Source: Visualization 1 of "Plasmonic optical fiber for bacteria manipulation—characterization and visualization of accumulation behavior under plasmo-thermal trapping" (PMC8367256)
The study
The authors 3D-print microstructure arrays by two-photon polymerization, coat them with gold, and study how bacteria in suspension behave near these plasmonic structures under laser light. The main work uses arrays on optical fiber tips; this movie uses arrays on planar substrates.

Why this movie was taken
It is a preliminary comparison of surfaces, with swimming Escherichia coli in a low-concentration suspension. No fluorescent marker is described. After a title card, the last frame shows six labelled microscope panels. Top row: plain Au surface, HSVA a = 300 nm, HSVA a = 700 nm. Bottom row: HSVA a = 800, 1,100 and 1,400 nm. HSVA is an array design; neither it nor a is defined in the text available. The squares are presumably the printed arrays. Each panel has a yellow cross, unexplained, possibly the laser position. Scale bars 20 µm. Frame interval, laser on/off times and playback speed are not given; many frames are repeats, and other designs may appear in between.

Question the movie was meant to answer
How do swimming E. coli behave near the different surfaces, and does array geometry make any difference?

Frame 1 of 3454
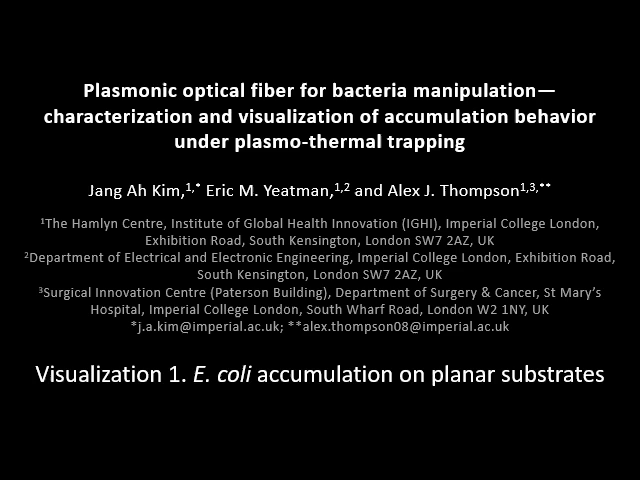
The system is a sparse suspension of swimming *Escherichia coli* above gold-coated surfaces. From other work, each cell is a rod about 1 µm wide and 2 µm long, driven at roughly 20-30 µm/s by a bundle of helical flagella whose rotary motors run on ion flow across the inner membrane. Counter-clockwise rotation gives runs, and clockwise switching, controlled by phosphorylated CheY, gives tumbles. Near a solid wall, hydrodynamic drag turns runs into circles and keeps cells close to it, so some gathering is expected even on bare gold.

Laser-excited gold also absorbs light and warms the water. Heating can drive convection and thermophoresis that carry cells passively, while warmth speeds the motors and can bias tumbling through the chemoreceptors (thermotaxis); too much heat would stop or kill them. Optical gradient forces may add a short-range pull. The experiment asks whether cells collect near the gold, and whether array geometry changes that.

This frame is only a title card, with no cells or surface in view, so the bacteria's starting state is unknown. Its wording, "accumulation" under "plasmo-thermal trapping", is the authors' interpretation; the coming frames must show whether cells gather, and whether they swim there, drift there or stick.

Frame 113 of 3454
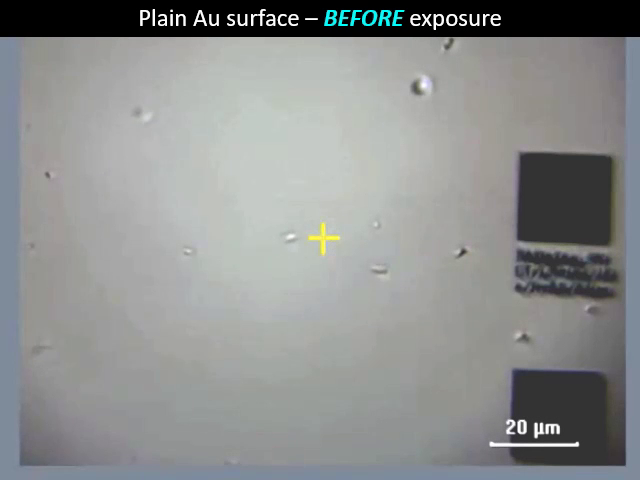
Before exposure, the bacteria are spread thinly over plain gold, with roughly a dozen cell-sized bodies in view and no cluster at the cross. This is the unheated baseline, since the caption puts it before exposure. The population appears mixed. Several bodies, including the tilted one beside the printed label and the one just above the lower square, keep both place and angle, so they are probably cells stuck to the gold, or debris. Others do not: a steeply angled rod to the right of the cross has gone, and a level rod now lies nearby, as expected if free cells swim through the focal plane. Two views cannot show whether it is the same cell, or separate swimming from drift.

The rods, about 3-4 µm long, stand out unstained, probably because their cytoplasm bends light more than water. Wall-hugging has not built a visible crowd here, so later gathering at the cross should be judged against this sparse start, discounting the stationary bodies.

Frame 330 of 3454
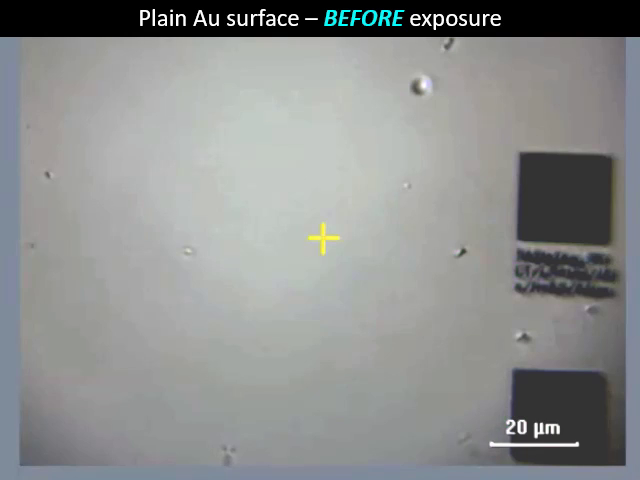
The free *E. coli* are swimming through the layer just above the gold without staying, so unheated plain gold is not holding a population at the cross. Both rods beside the cross have left, and others came into view by the upper square, beside the tilted stationary body and below the cross, each soon gone. By the end no distinct free rod remains near the cross.

One rod can be followed through five successive views. It passes right of the cross and bends steadily through about half a turn roughly 40 µm across, pointing along its path and covering a similar distance each time. That is flagellar swimming, not bulk flow, and the curve fits the circling known for *E. coli* close to a wall (PMC4438609), although its height is not shown. A small speck right of the cross, perhaps debris, creeps only about 11 µm over the whole interval, showing how weak any flow is.

The tilted body and several others keep place and angle throughout, strengthening the case that they are attached cells or debris. Much of the earlier count was therefore stationary, and the mobile number fluctuates even without exposure.

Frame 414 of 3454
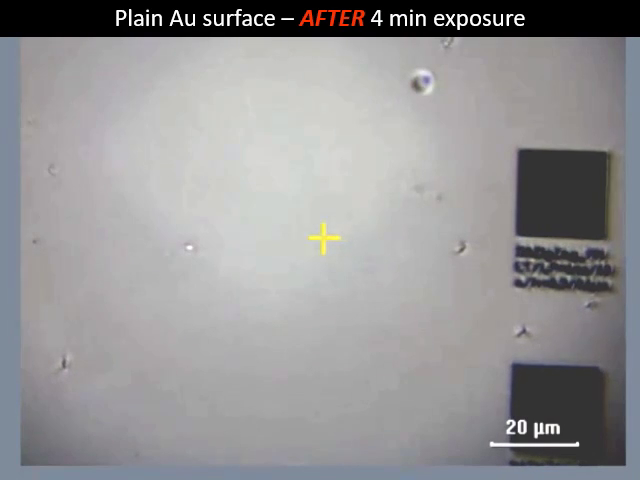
Four minutes of exposure, according to the caption, has not gathered *E. coli* on plain gold: the area around the cross is still empty, with no ring or attached patch. The exposure itself is not shown and the laser's current state is unknown, so a loose gathering that dispersed afterward cannot be excluded, but no lasting deposit of cells remains there.

The attached bodies, including the tilted one by the label, keep their places; their changing contrast tracks focus. Both bodies near the lower edge have gone, while one farther left has appeared. It shifts only about 2 µm and changes from a branched outline to a more upright one, perhaps a loosely tethered or wobbling cell. Two faint bodies between cross and upper square also linger, so fast swimming is less evident than before exposure.

Smooth gold probably absorbs little of the light and spreads its heat sideways, leaving too weak a thermal gradient to drive convection or bias swimming. With so few free cells, a small effect could be missed.

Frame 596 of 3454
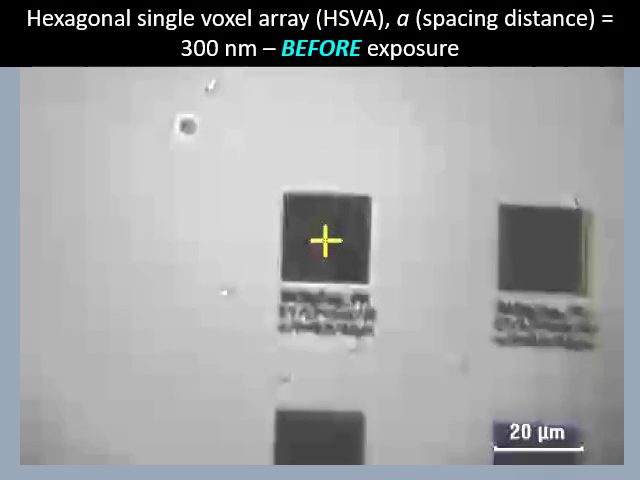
The free *E. coli* still do not build up on plain gold, but one shows that swimming continues after exposure. It comes in from the left, runs obliquely inward, passes about 8 µm from the bright attached speck, then turns sharply about 20-25 µm short of the cross and swims out of view. Equal steps either side of an abrupt turn look like two runs separated by a tumble, and its departure shows that nothing was drawing it in. The lower-left body changes outline as focus shifts and so do other fixed bodies, which weakens my earlier suggestion that it was a wobbling, tethered cell.

The test then moves to the 300 nm hexagonal array, *a* being the spacing. It appears to be the same patch of substrate shifted by about 53 µm: the ring-like body, its neighbour and the tilted body keep their positions relative to the array, confirming they are attached.

Before exposure, no cells are visible on the array, though its darkness could hide some. It reflects less than flat gold, so it may absorb more light and heat the water more. At 300 nm, a cell about 1 µm wide would span several voxels rather than settle between them.

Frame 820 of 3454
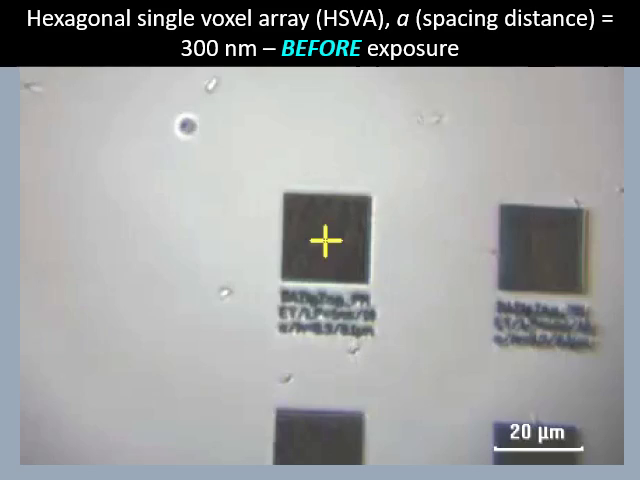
Swimming *E. coli* are visiting the gold around the 300 nm array without being held there, so this still looks like an unheated baseline. Single bodies come into view between the two lower squares, then near the edge of one of them, about 14 µm to the left of the marked array, and just off its upper right corner. None is still in place at the next view. This scattered turnover, with no shared direction, resembles that on plain gold before exposure and probably reflects runs and tumbles in and out of focus.

One faint speck above and between the two full arrays persists, so it is probably attached. By the end a second body lies about 3 µm from it. A passing cell pausing there would explain this better than division, since nothing elongated beforehand.

The array's texture alone, without exposure, gathers no visible ring or patch of cells. Individual cells over its dark surface could still be missed, so its margins are the more reliable reference.

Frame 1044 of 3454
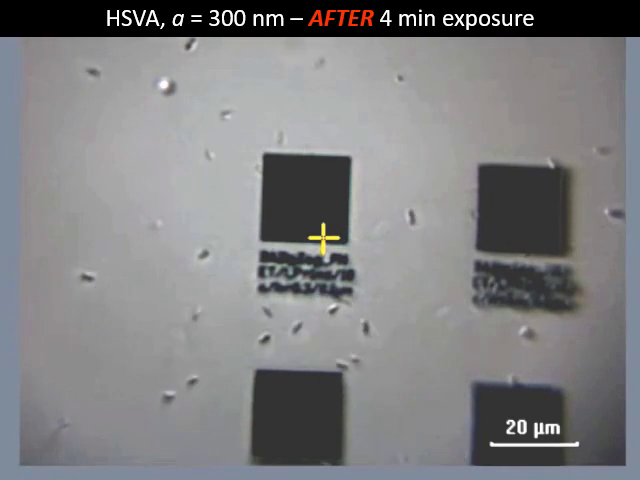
After the stated four minutes of exposure, the *E. coli* are densely gathered around the 300 nm array, with roughly 30-35 free bodies against a handful before, the first clear rise in the movie. The crowd is greatest when the clip opens, then roughly halves to about 15-20 cells. It is loose, not a deposit: rods change place and angle at every view, those clustered at the array's right edge leave, and the later cells lie more to its left and below. This exchange suggests that many still swim and disperse, though some drift is possible.

The dark array probably absorbed more light than plain gold, so warmed water may have carried cells in. In other work, convection toward heated gold draws particles from more than 30 µm away (PMC5386207), and buffer-adapted *E. coli* also swim toward warmth (PMC5578741). Their arrival is not shown, and the early blur makes the count approximate; cells over the array stay hidden.

The speck above and between the arrays persists without its neighbour, supporting a passing cell. Attached bodies and array have shifted together about 10 µm, so the cross no longer marks the array's centre.

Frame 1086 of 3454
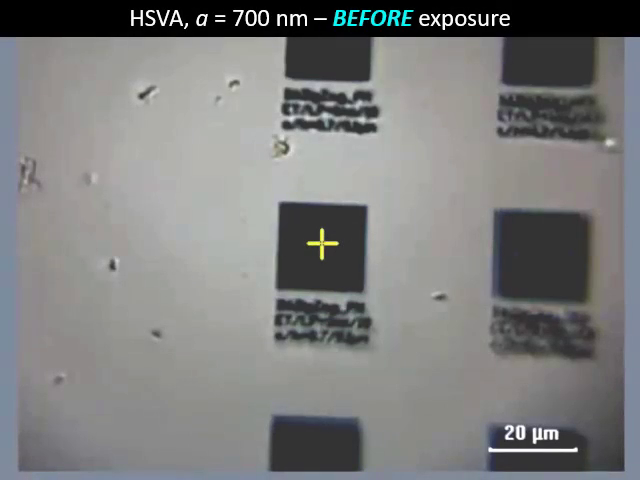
The free *E. coli* are sparse again: this is the baseline at the 700 nm array, a new field rather than the previous crowd dispersing. Only about ten bodies lie on the surrounding gold, none gathered at the array's margins. If the arrays were filmed in sequence in one suspension, this weakens general settling as the cause of the crowd at 300 nm and favours a local effect of exposure, though uneven cell density remains possible.

Most bodies keep place and angle, including the tilted rod, the ring-like body below the upper label and two dark bodies left of the array, so they are probably attached cells or debris. Three others disappear, and a level rod appears about 13 µm from where a steep one lay beside the marked array's label. Swimming through the thin focal layer would explain this, but the rods cannot be matched.

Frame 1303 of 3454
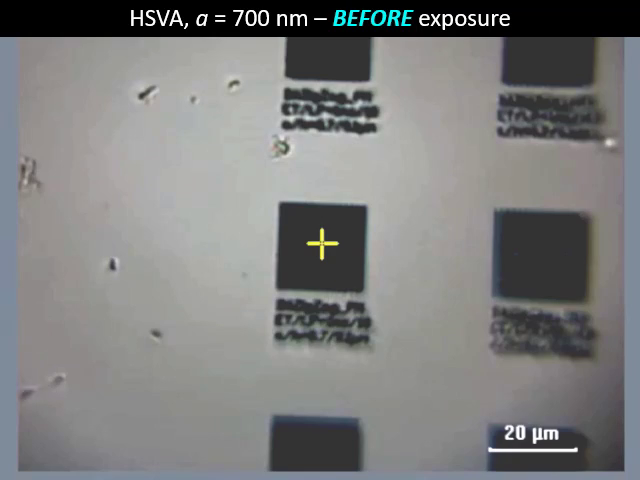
The *E. coli* suspension stays sparse and unheated at the 700 nm array, with free cells passing through and none gathering at its margins. The rod to the right of the marked array can be followed for about nine successive views. It pauses, moves off, turns back, runs down past the array's label and then leaves view. Changing step lengths and sharp changes of heading are what run-and-tumble swimming would produce, and they rule out simple drift for this cell. Later, single bodies come and go near the lower array, and by the end a rod lies about 7 µm from an attached body near the lower left, joined to it by a faint streak. That is probably a swimmer caught in passing; nothing elongated beforehand to suggest division.

One small speck behaves differently: it drifts about 6 µm away from the ring-like body, slowly and mostly in one direction, while neighbouring attached bodies stay put. It is probably a non-motile cell or debris carried by weak flow, much slower than the rods. Background flow therefore exists without exposure, but it is too slight to concentrate cells here. Cells over the dark array remain hard to see.

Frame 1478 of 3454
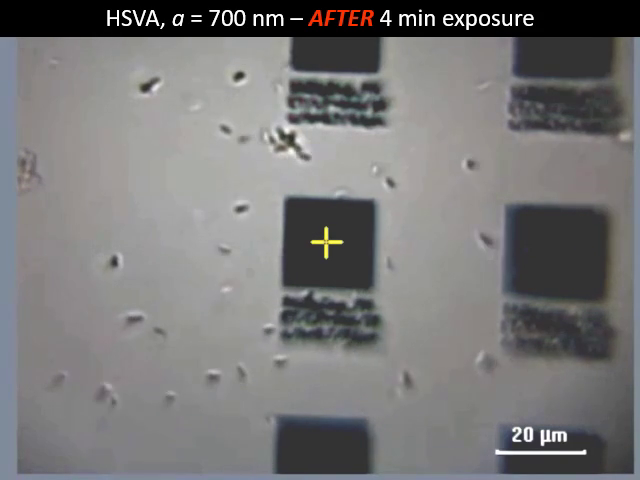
After the stated four minutes of exposure, the *E. coli* are again much more numerous, with about 30 free cells around the 700 nm array when the clip opens, against a handful before. A second rise, in the same field, makes uneven cell density a weaker explanation and favours a local effect of exposure, although the gathering itself is not shown.

The crowd then loosens to perhaps 15-20. Cells first press along the array's upper and left margins; by the end they are spread more widely, mainly to its left and below, at mixed angles. They are probably swimming or diffusing away once the heating stopped, so they are held only reversibly. One rod near the right-hand array stays within a few µm for most of the clip while pointing many ways, as a weakly tethered cell would.

The ring-like attached body is now a larger cluster of rod-like lobes, about 8 µm across against about 5.5 µm before exposure at similar focus, so the growth is probably real. One more rod then comes alongside its left flank and stays, while others touch it for a few views and leave. Passing cells therefore do stick, making it a possible seed for lasting attachment.

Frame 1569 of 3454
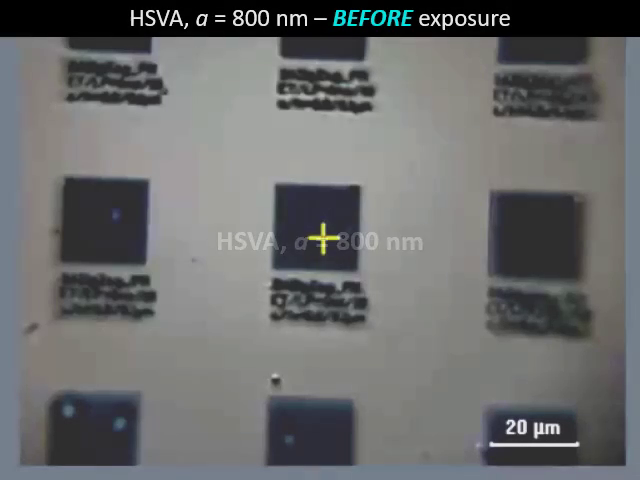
The *E. coli* crowd at the 700 nm array persists while its members keep changing. Rods left of and below the array take new places and angles at every view, but the overall number falls little. Swimming cells probably remain near the wall or re-enter the focal layer, so dispersal after exposure is slow, although drift and diffusion may contribute.

The clump resolves into a rosette of about six rod-like lobes, each roughly 2-3 µm long, supporting attached cells as its makeup. The rod that had just lined up at its lower right tip is gone, so that contact was brief, but the cell gained earlier on its left flank stays. Focus reverses the cells' contrast here, yet the rosette keeps its extra lobe through the reversal. A rod beside it by the end may only be passing.

The 800 nm field then starts nearly empty: a compact body below the marked array, a rod at the far left and a few specks. This again argues against general settling. Fixed spots on neighbouring arrays, perhaps stuck cells or debris, show that bodies over these arrays can sometimes be seen.

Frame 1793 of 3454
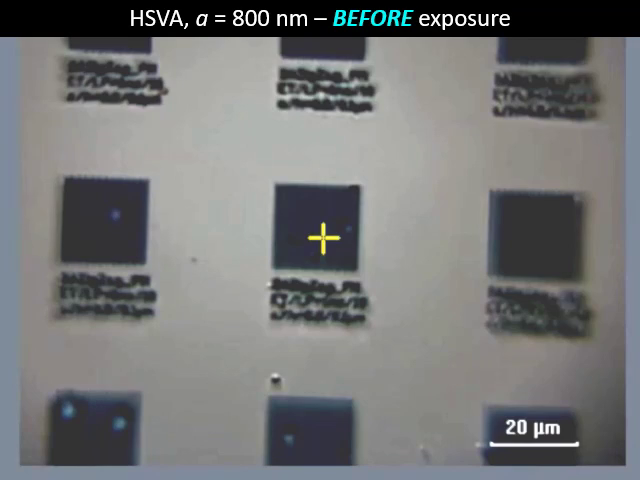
The 800 nm array is still at its unheated baseline: free *E. coli* pass through the layer near the gold one or two at a time, and none are held. The rod at the far left gives way to another about 11 µm away and then none. Single bodies show up right of the compact attached body, about 13 µm right of the marked array, at the corner of the array below, within 2-3 µm of the marked array's edge, and finally between the lower arrays. Each is gone by the next view. A cell so close to the edge still leaves, so unheated array texture is probably not capturing swimmers. Runs and escape from focus explain this better than a shared flow, though the cells cannot be matched.

The compact body, the speck between the arrays and a faint body near the lower edge stay put, so they are probably attached cells or debris. A faint spot right of the cross, on the array, also persists; the fading label may have hidden it at first, so it is not clearly a new attachment.

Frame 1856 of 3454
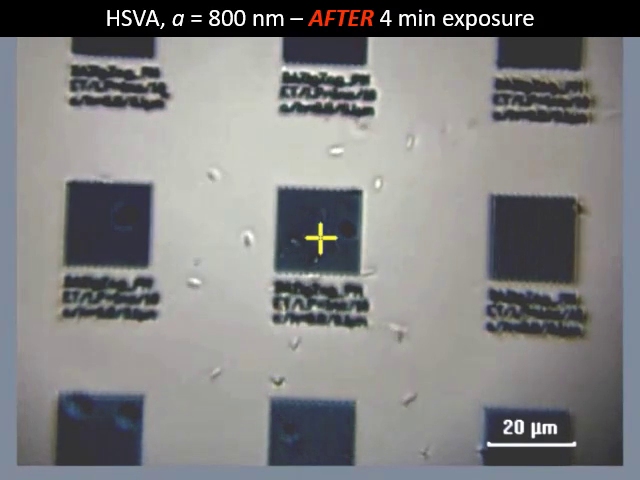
After the stated four minutes of exposure, the *E. coli* form a loose crowd around the 800 nm array: about 15 free cells where they had been passing one or two at a time. This third rise, absent on plain gold, strengthens the case that heated arrays gather cells, although the gathering again goes unseen and focus has changed. The starting crowd is about half of those at 300 and 700 nm, but one exposure per array is not enough for a firm ranking.

The crowd first lies mostly within about 35 µm of the marked array, as a local heat source drawing in warm convective flow would predict. Rods then change place and angle at every view, and some reach the right-hand array; one remains at its corner over the last two views. The overall number barely falls, so cells are probably swimming outward, with drift possible.

Several faint streaks on the marked array persist, perhaps cells retained there, though earlier focus may have hidden them. The spot right of the cross becomes a dark disc, as do spots on neighbouring arrays, so this is optical rather than growth. Cells pass beside the compact body without building a clear clump.

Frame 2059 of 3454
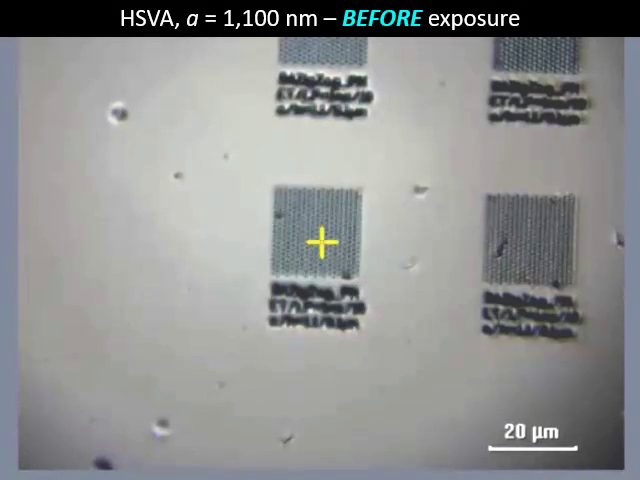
The *E. coli* around the 800 nm array stay loosely gathered but keep exchanging, with perhaps a modest fall from about 12 to about 9 free cells. Rods near its left and upper margins take new places and angles at every view, consistent with continued swimming near the wall. The rod at the right-hand array's corner has gone, so it had only paused. Another cell visits the compact attached body and leaves, and a V-shaped pair to its left is brief, more likely crossing swimmers than division. The faint streaks on the marked array do not move, so they are either firmly retained cells or fixed debris.

The 1,100 nm field then starts sparse, with about ten bodies on the gold and no crowd. One view cannot separate swimmers from attached cells. Its lattice is now resolved, at a scale close to a cell's width, so cells might fit its relief better. Dark bodies already sit on both full arrays and must be discounted later. This array looks paler, but absorption at the laser wavelength remains unknown.

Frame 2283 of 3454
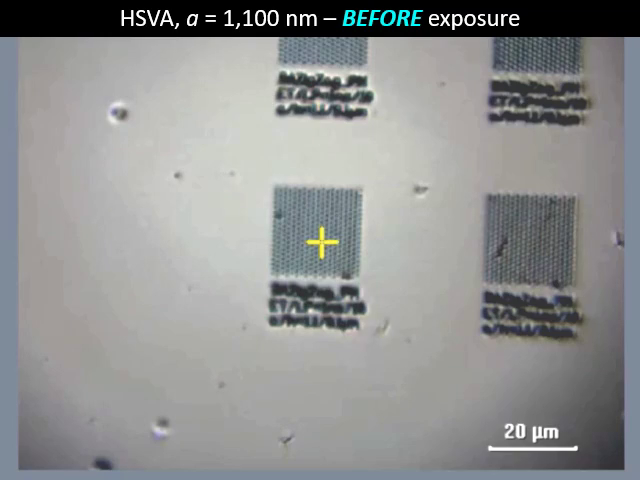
The 1,100 nm array is still at its unheated baseline: free *E. coli* visit one or two at a time, and the marked array retains none. The faint rod to its right leaves, a bright body touches its upper right corner only briefly, a blurred one passes above the right-hand array, and by the end a tilted rod lies beside the printed label. Runs and escape from focus explain this turnover better than flow. Nearly all the other bodies keep their places, so most of the initial ten are probably attached cells or debris. One small speck moves only about 4 µm, probably a non-motile cell or debris in weak flow.

A faint tilted streak appears late on the right-hand array and then lies about 2 µm lower, perhaps a cell moving over it, though lattice contrast makes this uncertain. The brief corner visit gives no support to my suggestion that cell-sized relief might hold cells without heating, though one contact is a weak test.

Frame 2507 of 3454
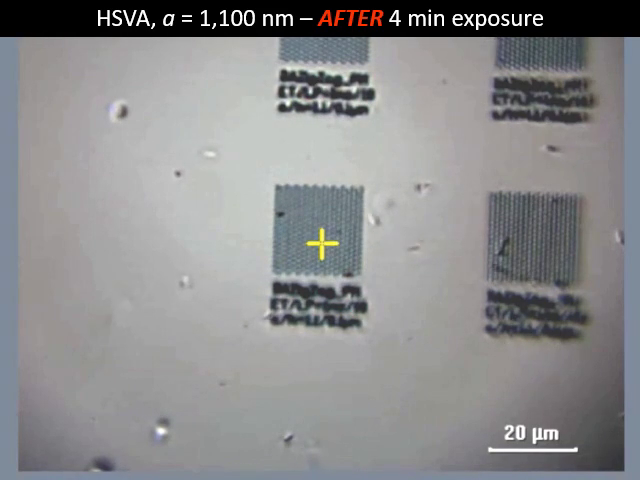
The *E. coli* first lie in a local group beside the 1,100 nm array after exposure, and the group soon breaks up. A dozen or so free cells are in view at the start, seven or eight of them soon within about 20 µm of its upper edge, where there had been almost none. Shortly afterwards only one or two remain there, while others lie left of and below the array. This strengthens the case for gathering near the heated spot, probably by convection with the cells then swimming free, though their arrival is again unseen. Free cells then fall to about four or five, a clear decline, while those left keep changing place and angle.

A rod left of the cross stays over the array for several views, turning as it does, and then vanishes, so cell-sized relief still shows no lasting capture. The earlier streak on the right-hand array has gone too, favouring a visiting cell, though focus has shifted. One body about 19 µm left of the marked array's label stays within roughly 3 µm to the end while swinging to new angles, as expected of a living cell tethered to the gold.

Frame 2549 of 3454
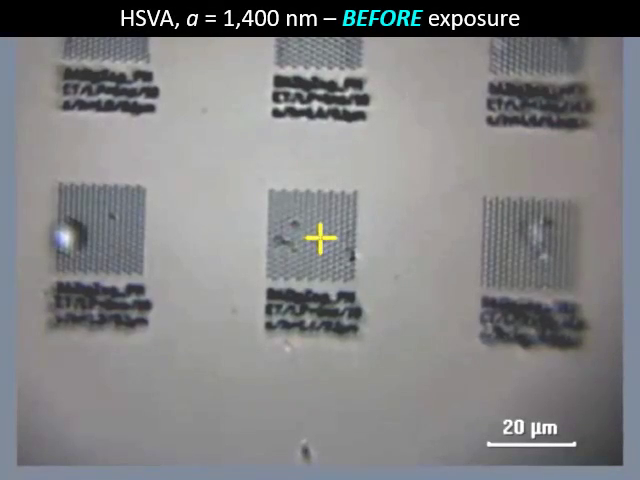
The test has moved to the 1,400 nm array before exposure, where free *E. coli* are almost absent from the layer near the gold. No rod is clearly swimming at the marked array's margins, so this is a new baseline, not the 1,100 nm crowd dispersing. If the fields were filmed in sequence, this again argues against general settling, though so short a view could miss occasional swimmers.

Nearly everything visible stays put, including the body near the lower edge, the bright speck below the marked array's label and irregular dark marks 5-10 µm left of the cross. The marks could be cells lodged in the relief, debris or printing defects. Since they precede the stated exposure here, they cannot later count as laser-driven capture. The roughly 7 µm round body on the left-hand array is too broad for one *E. coli*, so it is probably debris, a bubble or a clump.

With the spacing now 1,400 nm, the relief is somewhat wider than a cell, but its effect on swimmers remains untested.

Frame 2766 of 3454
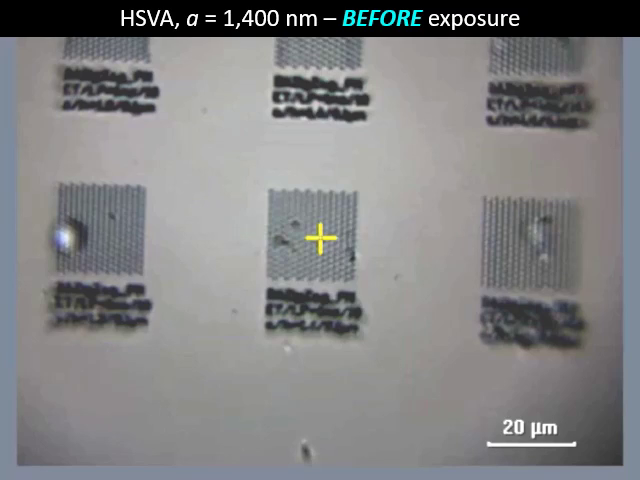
The *E. coli* layer near the 1,400 nm array is quiet but not quite empty. A faint rod passes through the gold beyond the right-hand array, changing place over several views before it is lost, so at least one cell still swims here. None is seen at the marked array's own margins, and visitors are fewer than in most earlier baselines of similar length. Local cell density may be low, motility may have declined as the suspension aged and used up oxygen, or the focus may sit where passing cells show poorly; the movie cannot separate these. Fast swimmers could also cross between views.

The dark marks left of the cross, the body near the lower edge and the small specks hold their places, so they are attached cells, debris or defects. The round body on the left-hand array neither grows nor shrinks, which gives no sign of an actively changing bubble but does not identify it.

Unheated relief at this scale gathers no cells, but with so few visitors this barely tests whether it could hold them. Any later crowd should stand out clearly.

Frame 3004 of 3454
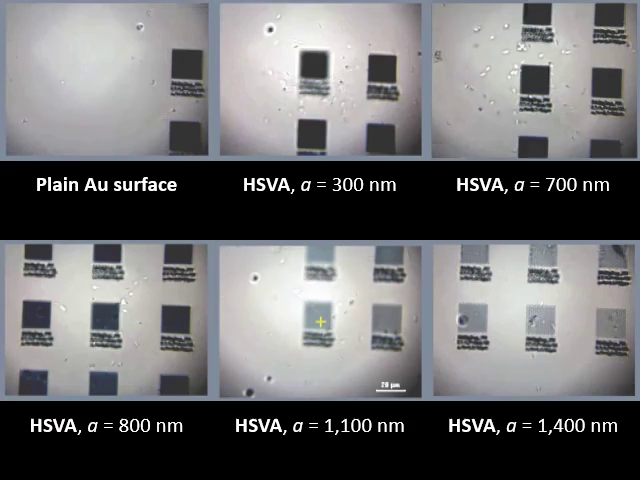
The *E. coli* do not gather at the 1,400 nm array after the stated four minutes of exposure: no loose crowd forms, only single visitors. Rods appear above the marked array, then about 13 µm to its right, then near the lower right, and finally just above the array's upper edge, and none settles on the gold.

The array itself receives at least one cell. Beside the dark marks, bright rod-like lobes form a V late in the clip; one arm then stands a few µm away and is gone by the next view, while the other stays. A change this fast, after the field has stopped shifting, suggests a cell that touched the occupied site briefly and left. The remaining lobe and the bright rod at the right edge persist, but marks were there before exposure and focus has changed, so new trapping is doubtful.

Across the surfaces, post-exposure crowds were largest at 300 and 700 nm, smaller at 800 nm, small and brief at 1,100 nm, and absent here and on plain gold. The darker arrays probably absorb more light, warming water enough for convection to bring cells in. Visible darkness may not match laser absorption, however, and few swimmers were available here even before exposure.

